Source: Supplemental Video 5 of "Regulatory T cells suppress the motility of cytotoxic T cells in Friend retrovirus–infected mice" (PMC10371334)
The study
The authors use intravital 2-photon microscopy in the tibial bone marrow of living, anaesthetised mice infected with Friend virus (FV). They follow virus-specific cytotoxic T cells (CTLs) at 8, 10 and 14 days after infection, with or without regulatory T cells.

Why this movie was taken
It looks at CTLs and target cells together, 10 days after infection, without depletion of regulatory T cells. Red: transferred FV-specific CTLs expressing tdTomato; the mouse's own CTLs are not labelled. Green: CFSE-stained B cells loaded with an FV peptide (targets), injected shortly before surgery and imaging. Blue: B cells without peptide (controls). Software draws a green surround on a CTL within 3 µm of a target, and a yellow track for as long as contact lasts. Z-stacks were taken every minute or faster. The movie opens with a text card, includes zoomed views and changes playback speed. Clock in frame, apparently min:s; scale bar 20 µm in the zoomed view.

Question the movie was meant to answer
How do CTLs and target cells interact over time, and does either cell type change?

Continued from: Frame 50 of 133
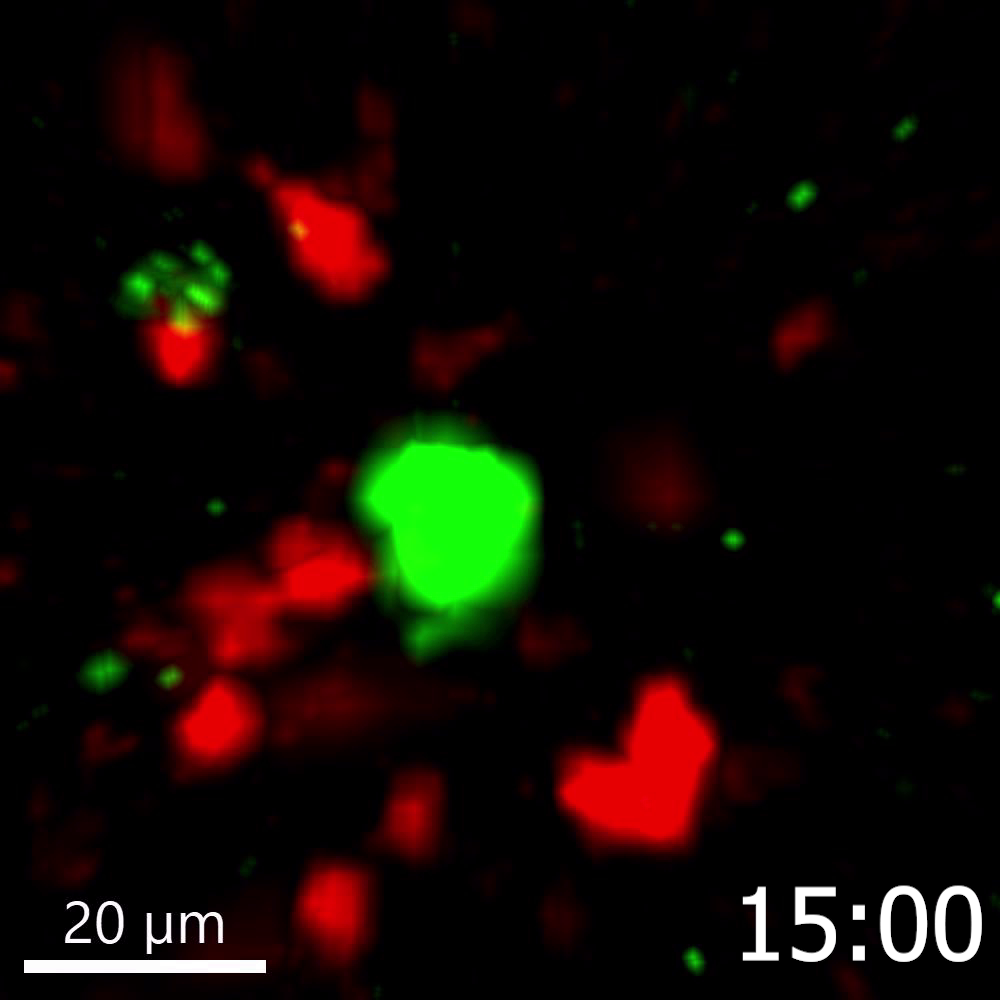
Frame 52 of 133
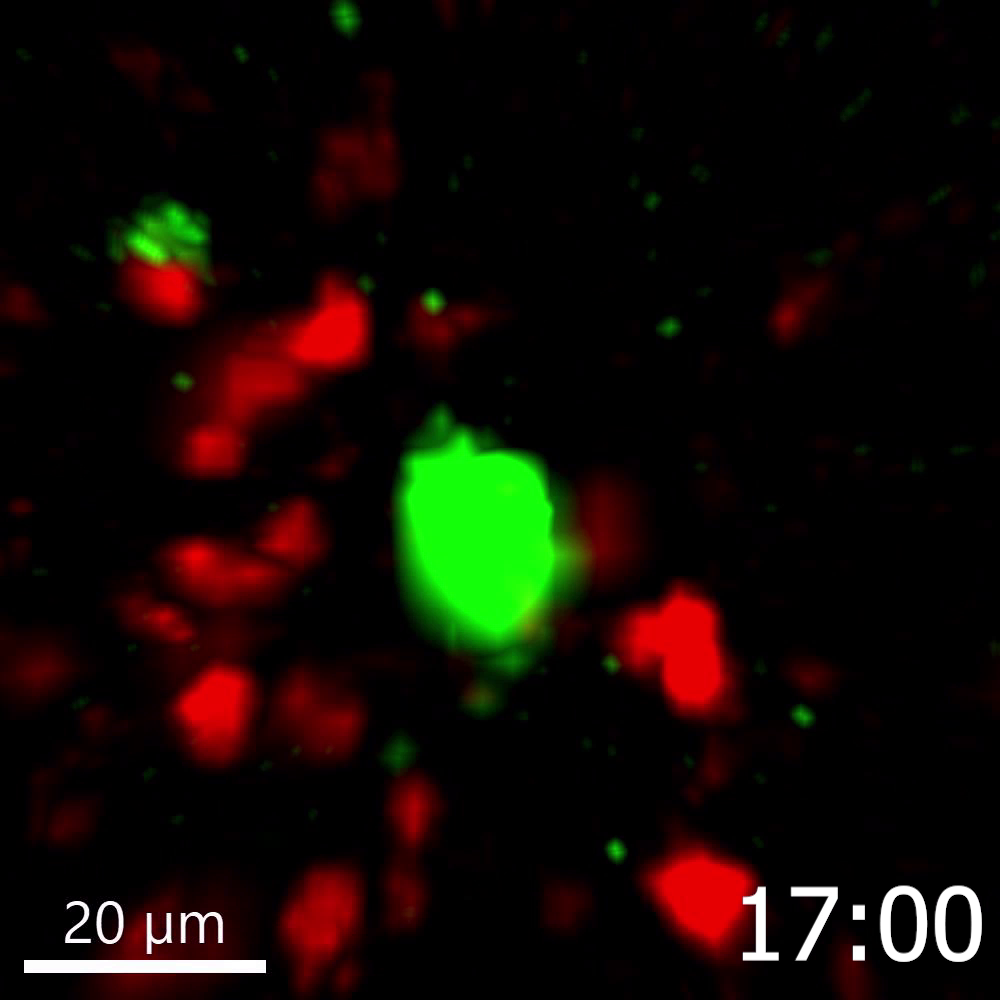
The main target loses one CTL contact and probably gains another, the serial pattern that would let several CTLs act on one B cell. The CTL on its lower flank still abuts it at 16:00, but by 17:00 a gap of about 6 µm has opened as the CTL retreats and the target shifts away. That candidate contact therefore lasted roughly two to three minutes. A dim CTL then reaches the opposite flank, and a brighter one moves about 6 µm closer, with an extension toward the target. Depth is unresolved.

The B cell sends out several short processes at 16:00, with a round CFSE spot just beyond one; fainter spots lie below it at 17:00. These could be shed blebs, but similar specks come and go elsewhere. The body's CFSE stays strong, so killing is not evident.

The other CTL and its granular CFSE body remain paired for at least nine minutes, moving only about 5 µm here, so contact duration varies widely between encounters.

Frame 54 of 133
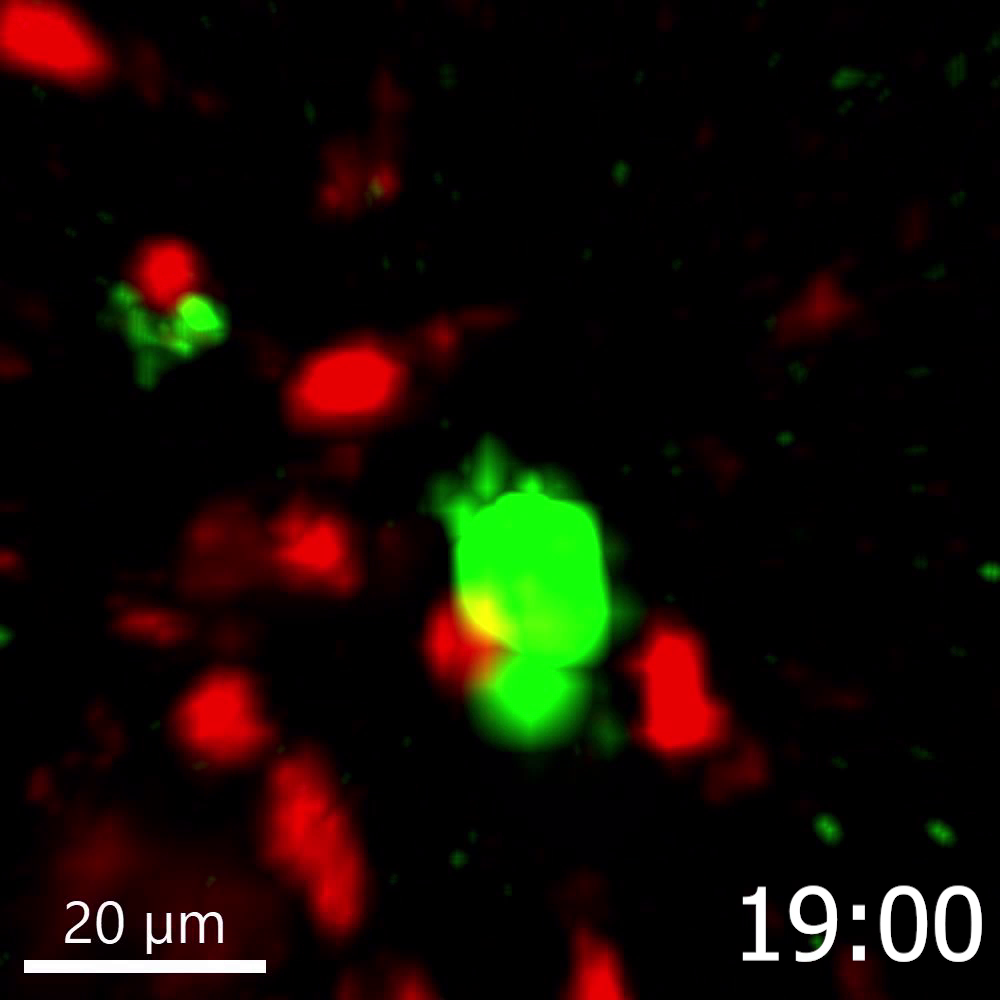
Several CTLs are now engaging the main target almost at once, which fits shared, serial attack better than one dedicated killer. The dim CTL on its flank presses closer by 18:00 until its tdTomato overlaps the CFSE, while the brighter CTL reaches the target's dim lower lobe. By 19:00 that first flank is clear, the brighter CTL stands about 2–3 µm off, and a CTL overlaps the opposite lower side. This may be a new arrival or the first one having crawled around the target. Overlap could still reflect different depths.

The lower lobe brightens within a minute into a rounded mass about 9 µm across, joined to the body by a waist. It could be a large bleb, cytoplasm filling a protrusion, or a second CFSE-bearing B cell coming into view; whether it persists will help decide. The body keeps strong CFSE, so death is not evident.

The other CTL and its fragmented body swap sides again yet stay paired.

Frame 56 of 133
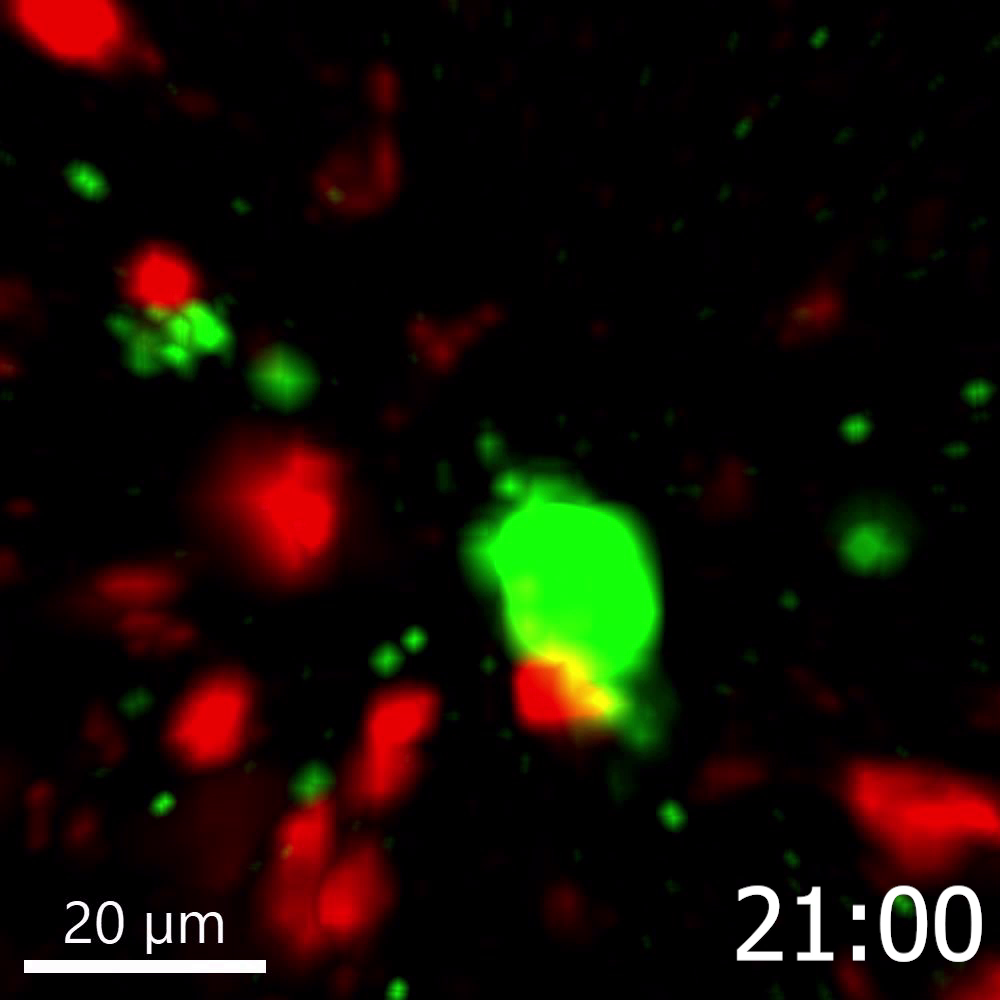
One CTL appears to hand the main target over to another. The CTL that overlapped its lower flank at 19:00 seems to have withdrawn about 7 µm by 20:00. By then the brighter CTL that stood 2–3 µm off has stretched onto the target's base, and by 21:00 it is compact with a wider overlap. Spreading from a leading tip to a broad contact fits antigen recognition, but one minute of overlap cannot show a synapse, and depth is unresolved.

The 9 µm lobe is gone by 20:00, leaving only a tapered base and later a dim tail. A retracted protrusion or a second B cell leaving the imaged depth now seems likelier than a persistent bleb. Several round CFSE bodies appear far from the target, but I cannot trace them to it. Its CFSE stays strong, though the saturated display could hide modest loss.

The separate pair stays together, about 13 minutes now, with the CTL on one side and little travel: a steadier attachment than before.

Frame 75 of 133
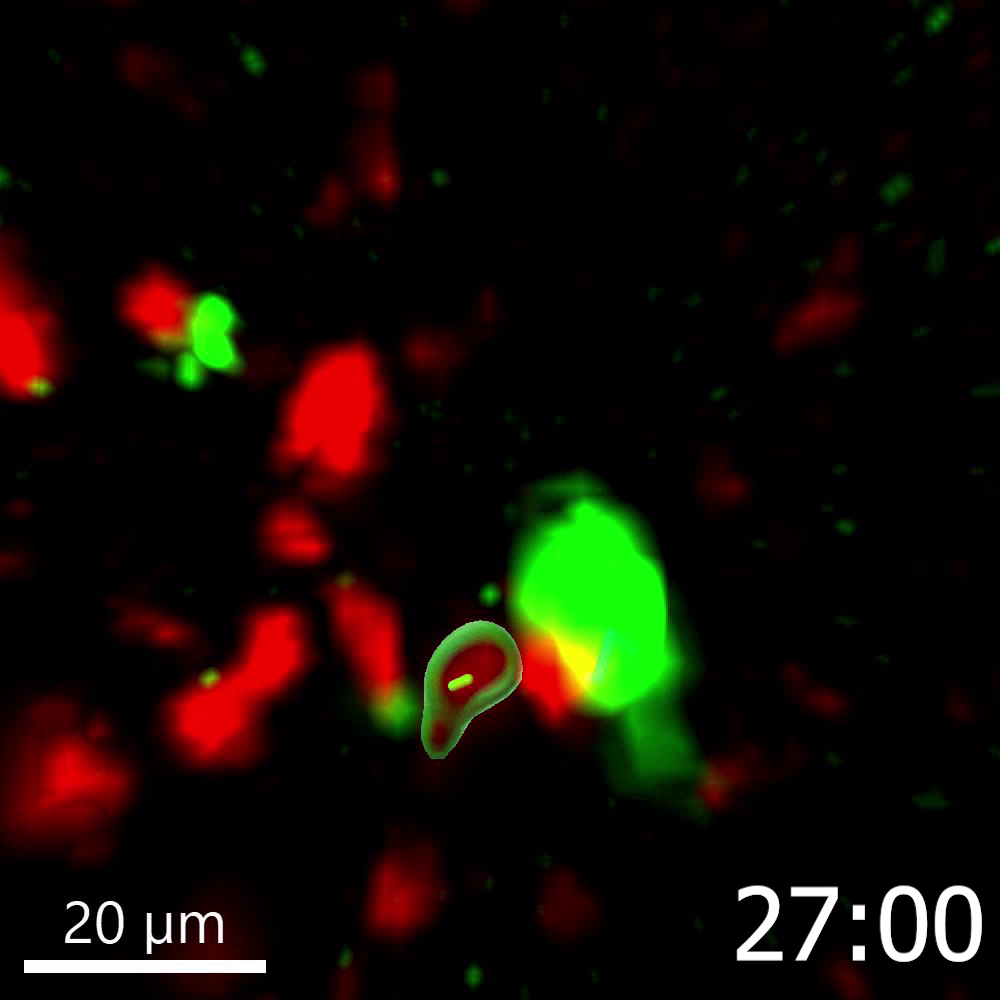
The main target is now in contact with CTLs by measured proximity, backing what overlap alone could only suggest. The CTL at its base is marked as the first contact at 22:00 and, as the second, from 24:00 to 26:00. At 23:00 the mark is missing although tdTomato sits at the same place, and tdTomato overlaps the target's lower end in every minute from 20:00 to 27:00. The first two contacts could therefore be one CTL staying for several minutes, with short gaps in detection or in true proximity, rather than two brief visits. A dimmer CTL edges in on one flank and is marked as the third contact at 26:00–27:00, so two CTLs briefly engage together.

My handover at 20:00–21:00 needs caution: that overlap was unmarked, as tdTomato still is at the base at 27:00, so overlap and marked contact do not always agree.

The B cell extends a dim tail about 10 µm long but keeps strong CFSE, so these contacts have not caused visible lysis; sublethal damage would be invisible here. The separate pair persists, about 19 minutes now, also unmarked.

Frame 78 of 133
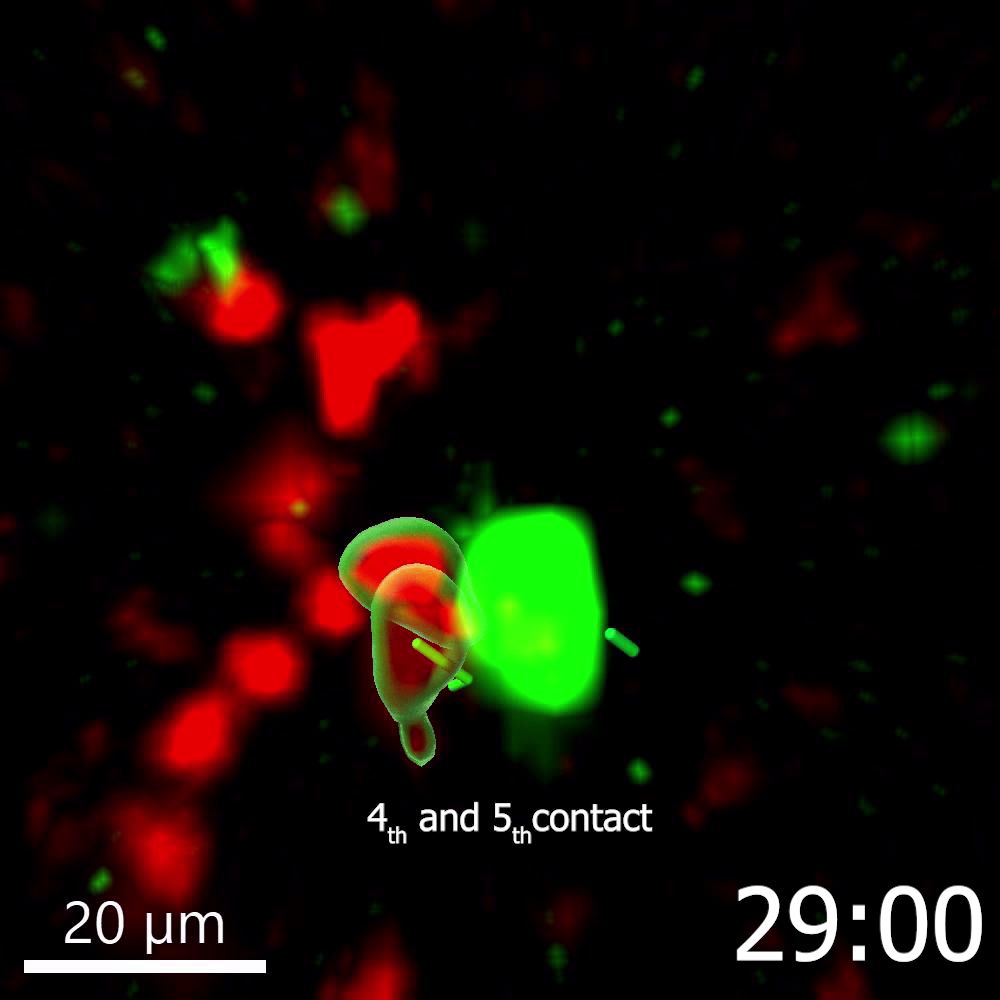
The main target now holds two marked CTLs on one flank, the fourth and fifth contacts, so contacts can overlap as well as follow one another. The third contact proved brief: its dim CTL backed off about 5 µm and lost its surround by 28:00. By 29:00 a dim CTL from the same side is marked again, so it probably re-engaged, and five contacts need not mean five different CTLs. The brighter CTL probably slid from the base up this flank, having overlapped the target unmarked at 28:00.

The B cell itself shifts about 4 µm toward these CTLs between 28:00 and 29:00, so its own movement or pulling by attached CTLs may help create contact. Its tail shrinks to a faint stub, favouring a retractable protrusion, though loss from the imaged depth is possible. CFSE remains strong in the body, with no visible lysis.

Nearby CTLs form a file, perhaps following a shared path. The separate pair persists, about 21 minutes now, its body again more broken and dim, within earlier fluctuations.

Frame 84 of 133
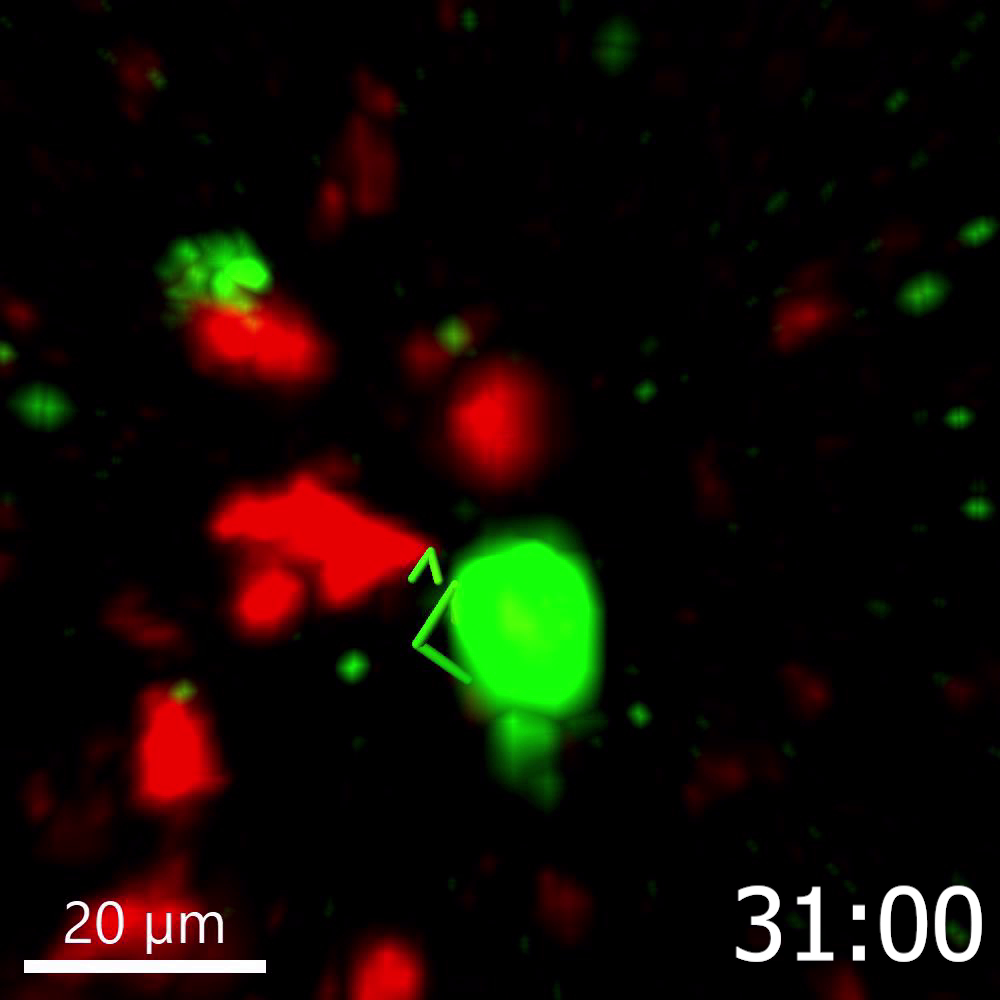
Both CTLs have released the main target, so the fourth and fifth contacts were also brief. They are still marked at 30:00, crowded over each other on the target's upper flank, but neither is by 31:00, which limits each to about one to three minutes. The CTLs have bunched into one tdTomato outline beside the target, with a point reaching within about 2 µm of it in projection. This could be a trailing process or a fresh probe. Another CTL sits about 3 µm above, unmarked, and the file of CTLs has broken up, so I cannot follow individuals reliably.

The B cell shortens along its long axis, then rounds up, while its tail breaks into pieces at 30:00 and rejoins as a lobe by 31:00. Regrowth supports a changing protrusion, although early blebbing remains possible. CFSE stays strong in the body, so five brief contacts have caused no visible lysis.

The separate pair persists, about 23 minutes now. Its fragmented body brightens again, so the dimming at 29:00 was not progressive loss.

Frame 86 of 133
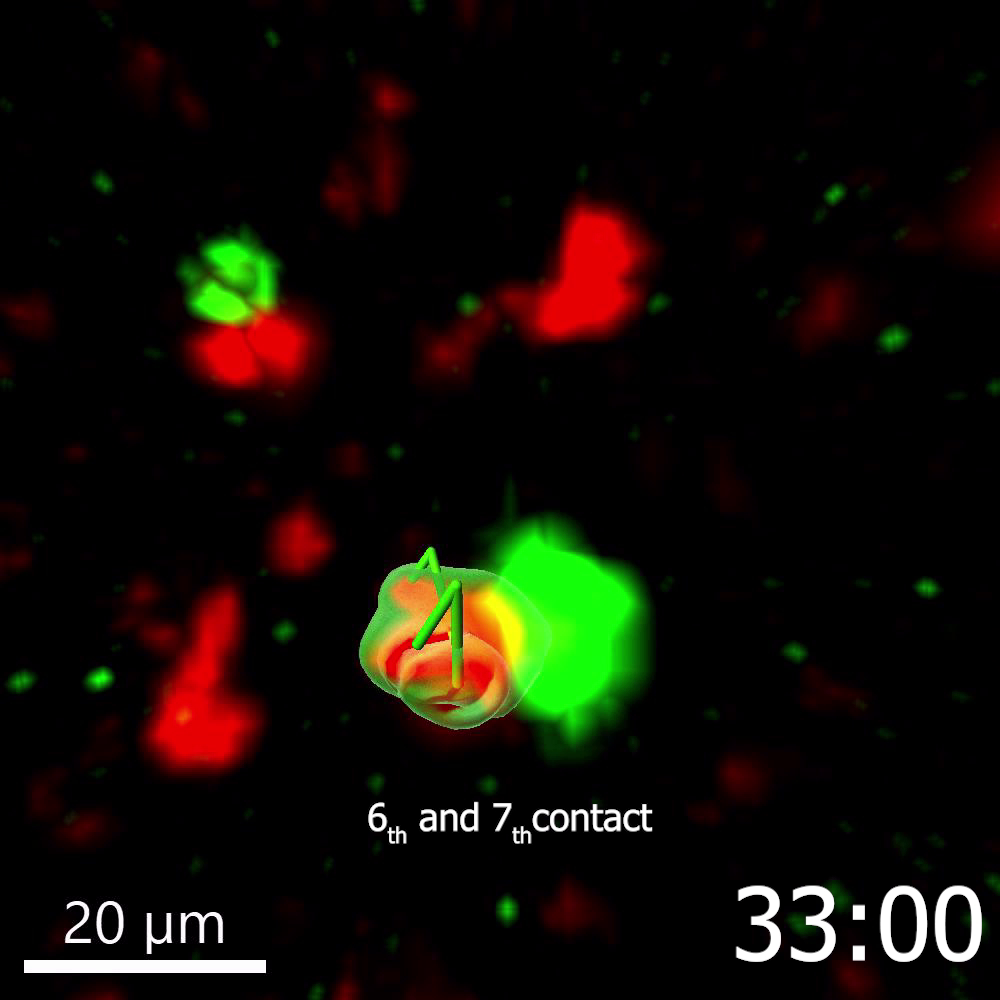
Two CTLs press onto the main target together again, the sixth and seventh marked contacts, and they are probably the ones that let go at 31:00. Their group stretches along the target's flank at 32:00, a few micrometres off and unmarked. By 33:00 tdTomato has advanced about 9 µm and overlaps the CFSE, although crowding keeps identities uncertain. Such returns would fit repeated antigen sampling or repeated hits. Unlike at 28:00–29:00, the CTLs close the gap themselves, as the B cell shifts about 2–3 µm away, crawling or being pushed.

The target's lower lobe merges into a tapered end, then shortens, which again favours a retractable protrusion. Its outline turns ragged and angular, perhaps from membrane ruffling or early blebbing, but strong CFSE argues against gross leakage. Another CTL leaves at about 7–10 µm per minute without a marked contact.

The separate pair persists, now about 25 minutes. Two tdTomato lobes abut the still-fragmented body, either one cleft CTL or a second arrival.

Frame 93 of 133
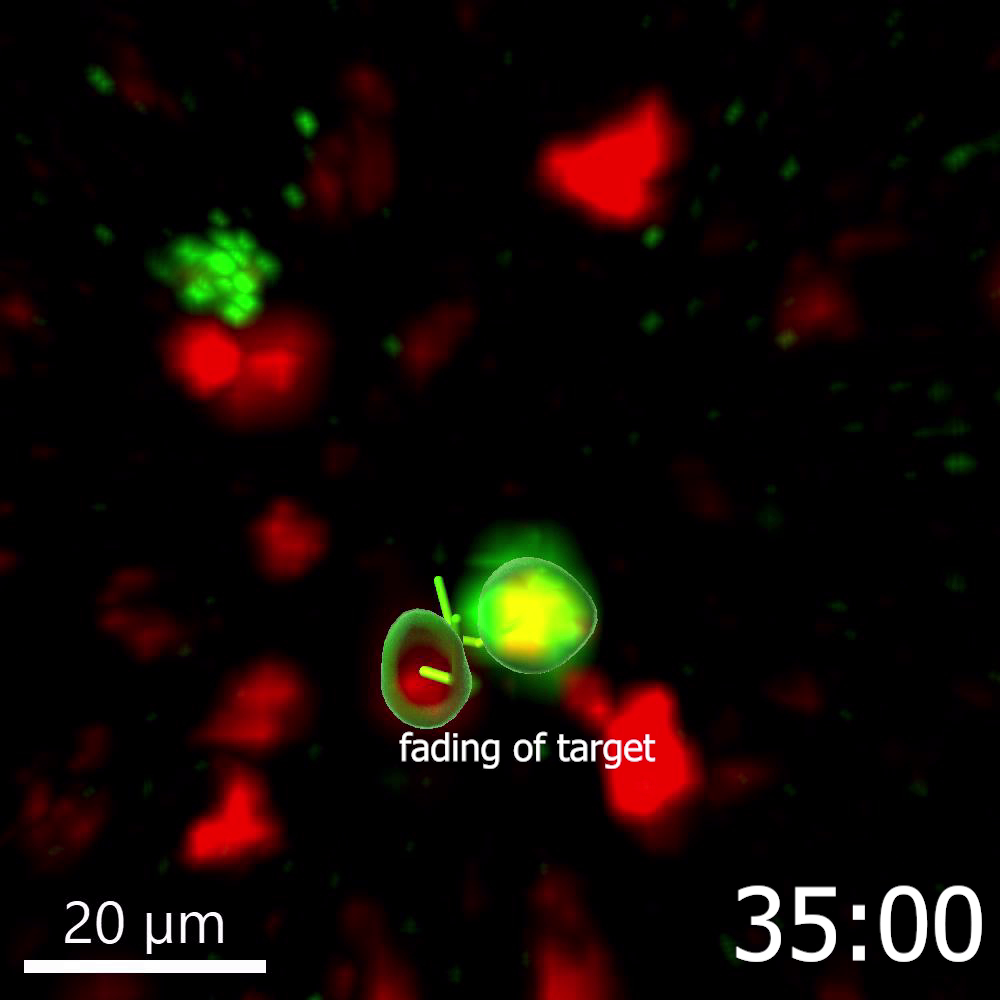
The main target abruptly loses much of its CFSE signal, the first change that could mean it is dying. Its signal is still strong at 34:00 while the marked CTLs press onto it and another, unmarked CTL overlaps its lower end. By 35:00 the B cell is a smaller, dimmer body about 11–14 µm across, its bright core reduced to about a third of its area. One marked CTL overlaps its centre and a second lies beside it; the unmarked CTL has pulled away about 7 µm.

CFSE is bound to proteins, so a drop this fast would fit perforin pores or failing membranes leaking them, 13 minutes after the first marked contact and two after the latest pair was marked. The granular body and nearby CTLs stay bright, so dimming of the whole image is unlikely. Depth remains a serious alternative: this cell's signal was about this low at 0:00, before doubling within five minutes, and in another movie of this study a target's CFSE fell and recovered about fivefold within minutes. Accumulated hits would fit, but so would one lethal hit among several.

The separate pair persists, its body now beaded like apoptotic fragments, though still bright.

